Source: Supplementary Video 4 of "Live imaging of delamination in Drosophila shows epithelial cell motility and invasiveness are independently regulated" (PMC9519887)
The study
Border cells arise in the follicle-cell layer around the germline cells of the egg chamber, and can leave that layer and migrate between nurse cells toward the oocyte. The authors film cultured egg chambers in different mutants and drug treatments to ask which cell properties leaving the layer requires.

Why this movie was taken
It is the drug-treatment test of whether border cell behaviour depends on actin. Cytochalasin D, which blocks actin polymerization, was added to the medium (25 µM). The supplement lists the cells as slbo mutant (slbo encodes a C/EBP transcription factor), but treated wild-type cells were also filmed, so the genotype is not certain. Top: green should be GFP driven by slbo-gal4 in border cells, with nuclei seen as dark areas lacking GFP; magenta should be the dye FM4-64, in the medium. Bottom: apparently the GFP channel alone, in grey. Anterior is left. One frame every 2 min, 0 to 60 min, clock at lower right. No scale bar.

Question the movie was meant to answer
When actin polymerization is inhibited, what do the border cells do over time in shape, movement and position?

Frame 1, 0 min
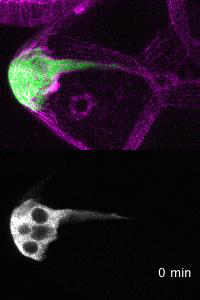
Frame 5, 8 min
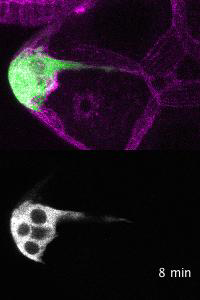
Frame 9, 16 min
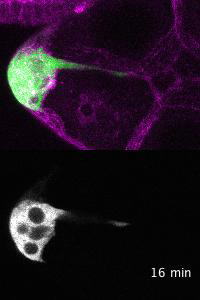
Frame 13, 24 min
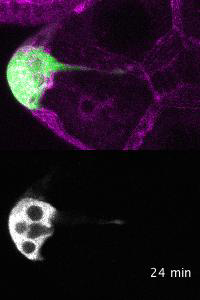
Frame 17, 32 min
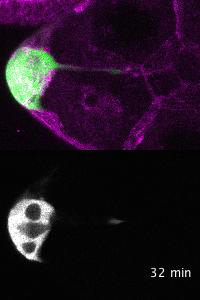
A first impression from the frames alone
The protrusion empties at mid-shaft first, leaves a distal bead, and only later lets its far end slide back. Frames: the shaft thins midway by about 8-16 min while the tip holds its distance. A GFP-filled bead forms near the tip, the base draws in by about 32 min, and the bead then moves toward the body by about one nuclear diameter by 60 min, with a thread still joining it to the base. Knowledge: a fluid-filled membrane tube that loses cytoskeletal support can pinch and bead under surface tension. Inference: the far end is anchored to or wedged between nurse cells, and draining, base withdrawal and tip release are separable steps. A simple actomyosin pull from the rear would more likely shorten the whole protrusion at once.

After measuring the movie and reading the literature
Drugged cell arm drains before tip lets go
In the one drugged fly egg chamber filmed (1 of 1), the long arm of the border cells lost its fluorescent cytoplasm first at mid-length and kept a small swelling near its far end, which held its place for roughly 18-28 minutes and then slid back on a thin thread; whether the drug causes this, and how, is untested.

Untested first: nothing here shows that cytochalasin D causes the sequence. There is one drugged movie, one chamber and one protrusion, with no vehicle control and no time of drug addition. Anchoring and surface tension also have no direct test.

What is seen, in 1 of 1 protrusion: the border cells' long arm does not simply shorten. GFP summed across the arm falls to half by 6 min at mid-shaft (x=92), by 28 min at the base (x=62) and by 36-48 min near the tip (x=112-122) in the projection. The single slice agrees on mid-shaft first and tip last, though there the base follows after only 6 min. A distal bead stays near x=115-120 until roughly 18-28 min, then slides about 20-22 pixels, some 1.5 nuclear diameters, toward the body. A thread with real GFP still joins it to the body.

Several measurements cut against the first reader's account. The bead is weakly present at 2-4 min, so the drug need not have made it. It dims at 18-20 min. Base withdrawal and tip release overlap at 18-32 min. The outermost single-slice signal stays out until 52 min, so the release time depends on panel and threshold. The bead's late fading in the grey panel is focal, because it stays bright in the projection. The body is not seen to enlarge.

The full sequence appears in 0 of 5 other movies, but only Video 9 has a comparable arm. Distal swellings without drug appear in 2 of 5 (Videos 9 and 1). Their persistence is shorter than in the drugged movie in projection (4 against 21 frames for Video 9) but not in single slices (10 against 9). A swollen distal end is therefore ordinary; emptying followed by backward sliding is what was seen only here.

The likeliest reading, about 55%, is that an arm without actin upkeep drains while its distal end, held for a time along the nurse-cell border, lets go later. Pearling is weakly supported by a single bead. A pull from the base is not excluded: an arm held at its tip would also thin in the middle, and a myosin regulator sits at the base and tip of these protrusions.

The source paper reports loss of extension maintenance in 17 wild-type cases, and its Fig. 2E3 shows the bead without comment. The slbo label is doubtful, since slbo mutants make no extensions. Beading of thin processes after cytoskeletal loss is known in axons. What is left as new is the order of events in one protrusion: real, modest, and a new case of a known kind.

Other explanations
These can act together, so the figures do not sum to 100%.
1. Pre-existing varicosity exposed by draining, not pinched off by the drug (about 50%). FOR: bead at 2-4 min; swellings without drug in Videos 9 and 1. AGAINST: neck ratio deepens about threefold; longer run in the projection.
2. Pearling of an unsupported membrane tube by surface tension (about 20%). FOR: thread plus bead. AGAINST: one bead, no repeat spacing, diameter not resolved, tension not measured; in axons the pearling I read about followed microtubule loss.
3. Residual actomyosin pull at the base (about 25% as a contributor). FOR: base withdraws early; the myosin regulator Misshapen sits at protrusion base and tip; cytochalasin does not directly inhibit myosin (established knowledge). AGAINST: no reporter here. An arm held at its tip and pulled from behind could also thin in the middle, so the first reader's argument against this fails.
4. Focus or tilt of the shaft (about 10% for the whole pattern). FOR: sections 2.5 um apart; late single-slice fade is focal. AGAINST: mid-shaft first and tip last in both panels. Leaving the stack is not fully excluded.
5. Nurse cells reshaping under the drug (about 20% as a contributor). FOR: body's outer edge moves 5 px anteriorly, interface shifts 2-3 px. AGAINST: posterior landmarks stay put.

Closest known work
Nearest: PMC9519887 (source, opened): same movie, with protrusion loss under cytochalasin D given as a count and the bead visible in Fig. 2E3. Left as new: only the measured order within 1 protrusion (mid-shaft, then base, then tip) and the thread.
PMC7190353 (opened in part): some axons pearl after nocodazole, "as is expected when microtubules are lost"; latrunculin A lowers axon tension. Similar mechanics; different cell, and a different drug for the beading.
PMC5660205 (opened in part; abstract): Drosophila axons in vivo with cytochalasin D; diameter increases when actin or myosin is disrupted. Opposite change in calibre.
PMC6718686 (opened in part): border cells; Misshapen at base and tip of protrusions, longer protrusions after its loss. No acute actin loss in the passages read.
From memory, not opened: Bar-Ziv et al. on pearling in cells after latrunculin; Datar et al. 2019 (cited in PMC7190353); Cai et al. 2014 (the id I tried, PMC4118667, was not in the open collection).

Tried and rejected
A first single-slice profile used the wrong rows and missed the shaft; redone. Frames 0, 2, 18 and 20 min dropped from the distal fits because the peak picker jumped to the base. Outward bead movement from 4 to 16 min (x 108 to 120) may be a change of peak and is not claimed as flow. Bleed-through, drift and repeated frames tested and rejected; bleaching judged unlikely from a rising body signal, with the saturation caveat. The neck detector also fires on late frames of Video 1, probably gaps made by nuclei along the migrating cluster; not counted as beads. Ten searches of open titles and abstracts found no report of this sequence, which is weak evidence of absence.

